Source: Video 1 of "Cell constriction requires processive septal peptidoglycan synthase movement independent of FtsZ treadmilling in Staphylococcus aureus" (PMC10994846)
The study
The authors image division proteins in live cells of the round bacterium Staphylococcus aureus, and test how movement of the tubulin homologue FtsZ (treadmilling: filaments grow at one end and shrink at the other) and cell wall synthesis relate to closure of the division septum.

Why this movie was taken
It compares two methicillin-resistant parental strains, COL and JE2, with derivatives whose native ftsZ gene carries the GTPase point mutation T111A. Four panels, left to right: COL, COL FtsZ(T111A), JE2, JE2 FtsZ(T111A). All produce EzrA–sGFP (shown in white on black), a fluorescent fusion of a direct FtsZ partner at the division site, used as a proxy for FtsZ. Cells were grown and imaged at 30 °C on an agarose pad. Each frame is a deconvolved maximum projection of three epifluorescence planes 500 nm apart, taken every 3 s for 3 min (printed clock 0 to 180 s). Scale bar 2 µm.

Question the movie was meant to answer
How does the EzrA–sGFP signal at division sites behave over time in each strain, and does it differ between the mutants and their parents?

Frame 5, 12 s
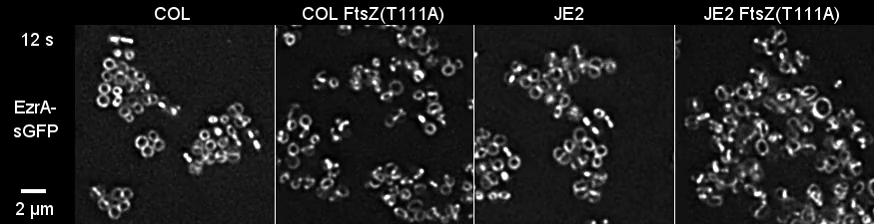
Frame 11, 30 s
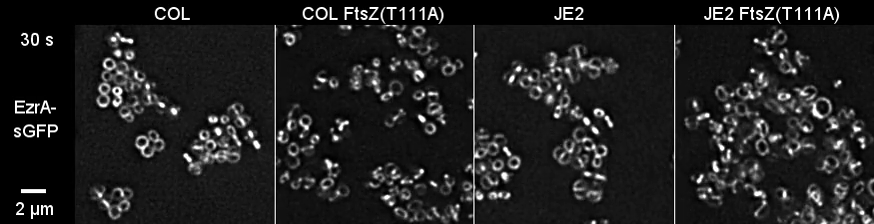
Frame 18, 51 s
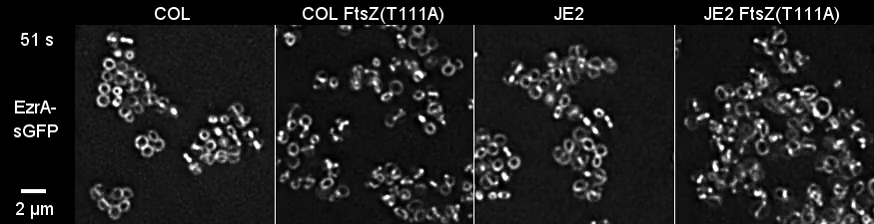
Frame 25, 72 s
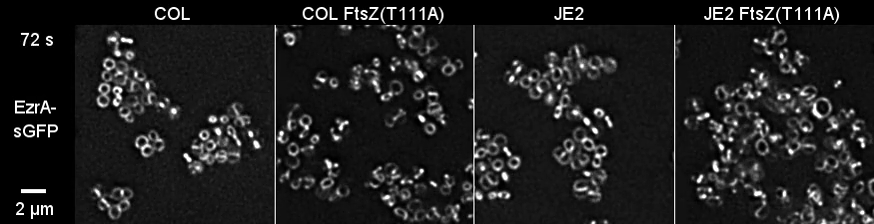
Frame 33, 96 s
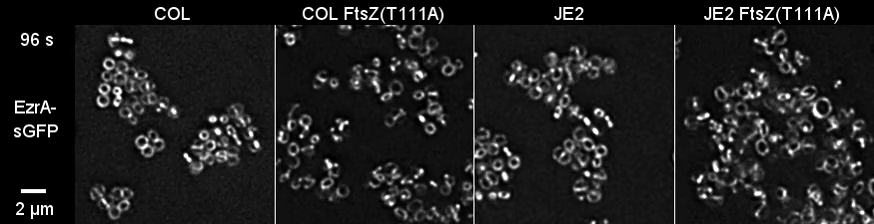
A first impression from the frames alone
EzrA repeatedly runs along one ring in the same direction and then spreads into peripheral arcs, about once a minute. Seen: runs toward the neighbouring cell at about 12-27, 63-84 and 129-144 s, with the bar emptying and arcs appearing around the cell between runs. Inference: one patch circling a ring about 0.8-1 µm wide at 25-30 nm/s would need roughly 85-125 s, longer than the interval between refills, so either more than one bundle circulates, the projected speed is too low, or bundles take a path outside the ring plane. The peripheral arcs favour the last. This would mean an uncondensed division site exchanges organised EzrA with nearby membrane in a regular, directionally biased way.

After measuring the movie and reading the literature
Protein patches circle twin D-shaped rings each minute
In one pair of probably still-joined daughter bacteria, division-protein patches run down the shared wall, return around both outer edges and come back about every 60 seconds over three cycles, which is best read as ordinary treadmilling around two new D-shaped rings that happened to start nearly in step.

What is not tested comes first. The movie has no membrane label and no depth, so in this cell neither a closed septum nor two separate rings is shown, and FtsZ is not imaged.

The movement is real. In one COL cell, EzrA-sGFP fills the bar, runs toward the neighbouring cell, leaves the bar dim and appears at the cell edge, three times in three minutes. Bar brightness repeats at about 60 s, a number resting on three cycles. Drift is under a tenth of a pixel and the cell's total signal changes by 4.5% while the bar changes by 24%, so protein is redistributed.

The first reader's puzzle comes from the assumed geometry. The arcs are not diffuse. Unwrapped, they are diagonal tracks that begin where a bar run ends, climb each side, and reach the far end of the bar as the next run starts, 33 s behind the bar. That is a closed D: flat along the septum, curved along the outer wall. The source Methods call nascent rings in late pre-divisional cells sparse and D-shaped, and PMC7427965 shows such divisomes in both attached sisters. The lower-left D is 2.2-2.6 µm, or 55-66 s at the published 39.6 nm/s. Against this, my direct slopes are somewhat slow, 26-38 nm/s with one outlier, the upper-right path could not be fitted, and its third pass barely moves.

Circulating patches beside a bar pass a track criterion in 16 of 37 hand-picked sites without drugs, in 3 of 11 with DMPI and in 0 of 7 with PC190723. Slowly fluctuating ring pixels fall from 20-24% in the parents to below 1% in T111A. This is the treadmilling the paper reports in Fig. 1.

What is left is one cell of 37 whose two rings turn as mirror images nearly in step. I found no report of that, but it looks like chance. The lag between the arcs grows from -3 to +3 to +10.5 s over the three cycles, as two independent rings of slightly different period would do; 36 other sites show mean mirror correlation 0.005 +/- 0.029; a JE2 cell with similar bar-arc alternation has arcs running in opposite directions; and bar peaks elsewhere range from 36 to 87 s. The low re-pairing frequency, 0.0008, does not correct for choosing this cell because it was striking. The main earlier S. aureus treadmilling paper could not be opened.

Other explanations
1. First reader's reading, one edge-on ring exchanging EzrA with membrane outside the ring plane. For: bar and arcs alternate. Against: arcs are directed tracks along a closed D, a known geometry at this stage. About 8%; not refuted without 3D. 2. One undivided compartment in which a bundle splits into two arcs and merges again. For: mirrored, nearly in-step arcs, no septum marker. Against: growing lag between arcs, no such coupling on average in 36 other sites. About 7%. 3. Two sister rings physically coupled. For: best lag -3 s, r 0.71 over the whole record, and re-pairing frequency 0.0008 of 1332. Against: that test ignores that this cell was picked for being striking; lag drifts; other sites average zero. About 4%. 4. Focus, rocking or an overlapping cell: about 1%; against, drift and near-constant total. Chance alignment of two independent rings is the account I keep: a rough figure of 6% per pair for within 3 s and the same bar direction (hand arithmetic) makes one or two such cells in 37 sites unsurprising.

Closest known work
PMC10994846 (source, opened): nearest. Same cells, D-shaped nascent rings, patch speeds and kymographs; no circuit period or sister phase found. PMC7427965 (opened, passages): D-shaped early divisomes in both attached sisters, COL EzrA-sGFP; static geometry, no circulation in passages read. PMC6386697 (opened, passages): S. pneumoniae nascent rings flanking a mature septum, bidirectional FtsZ motion, and reappearance intervals of bundles moving the same way, matching random simulation except at 32 s; no mirrored phase seen. PMC12272431 (review, opened, passages): general treadmilling only. PMC5823765, the earlier S. aureus treadmilling paper: not available, may already cover this. PMC8079713: search result only. Left as new: a full bar-plus-arc circuit in 1 cell, with two mirrored arcs starting nearly in step.

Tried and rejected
Mirror direction rule: excluding the target, 12 same to 4 opposite at threshold 0.2, 8 to 2 at 0.3, but 3 to 2 at 0.4; DMPI above 0.3 gives 1 same, 2 opposite. Several fits include neighbouring cells. Not claimed. General phase locking: mean about zero. A fixed one-minute clock: bar autocorrelation peaks above 0.25 in 10 of 37 sites, at 36-87 s. Bar-arc anticorrelation in both arcs below -0.5 among those 10: target and JE2 (597,177) only; in the latter the two arcs run in opposite directions (0.68, -0.59). Bar width as a test of two flat sides: uninformative. T111A arcs were not measured site by site because the cells are too misshapen; ring pixels with slow fluctuation above 0.2 are 19.8% COL, 0.1% COL T111A, 23.9% JE2, 0.7% JE2 T111A, and 19.7% COL against 0.5% with PC190723. One T111A group viewed by eye shows mostly fixed patches with slow changes.

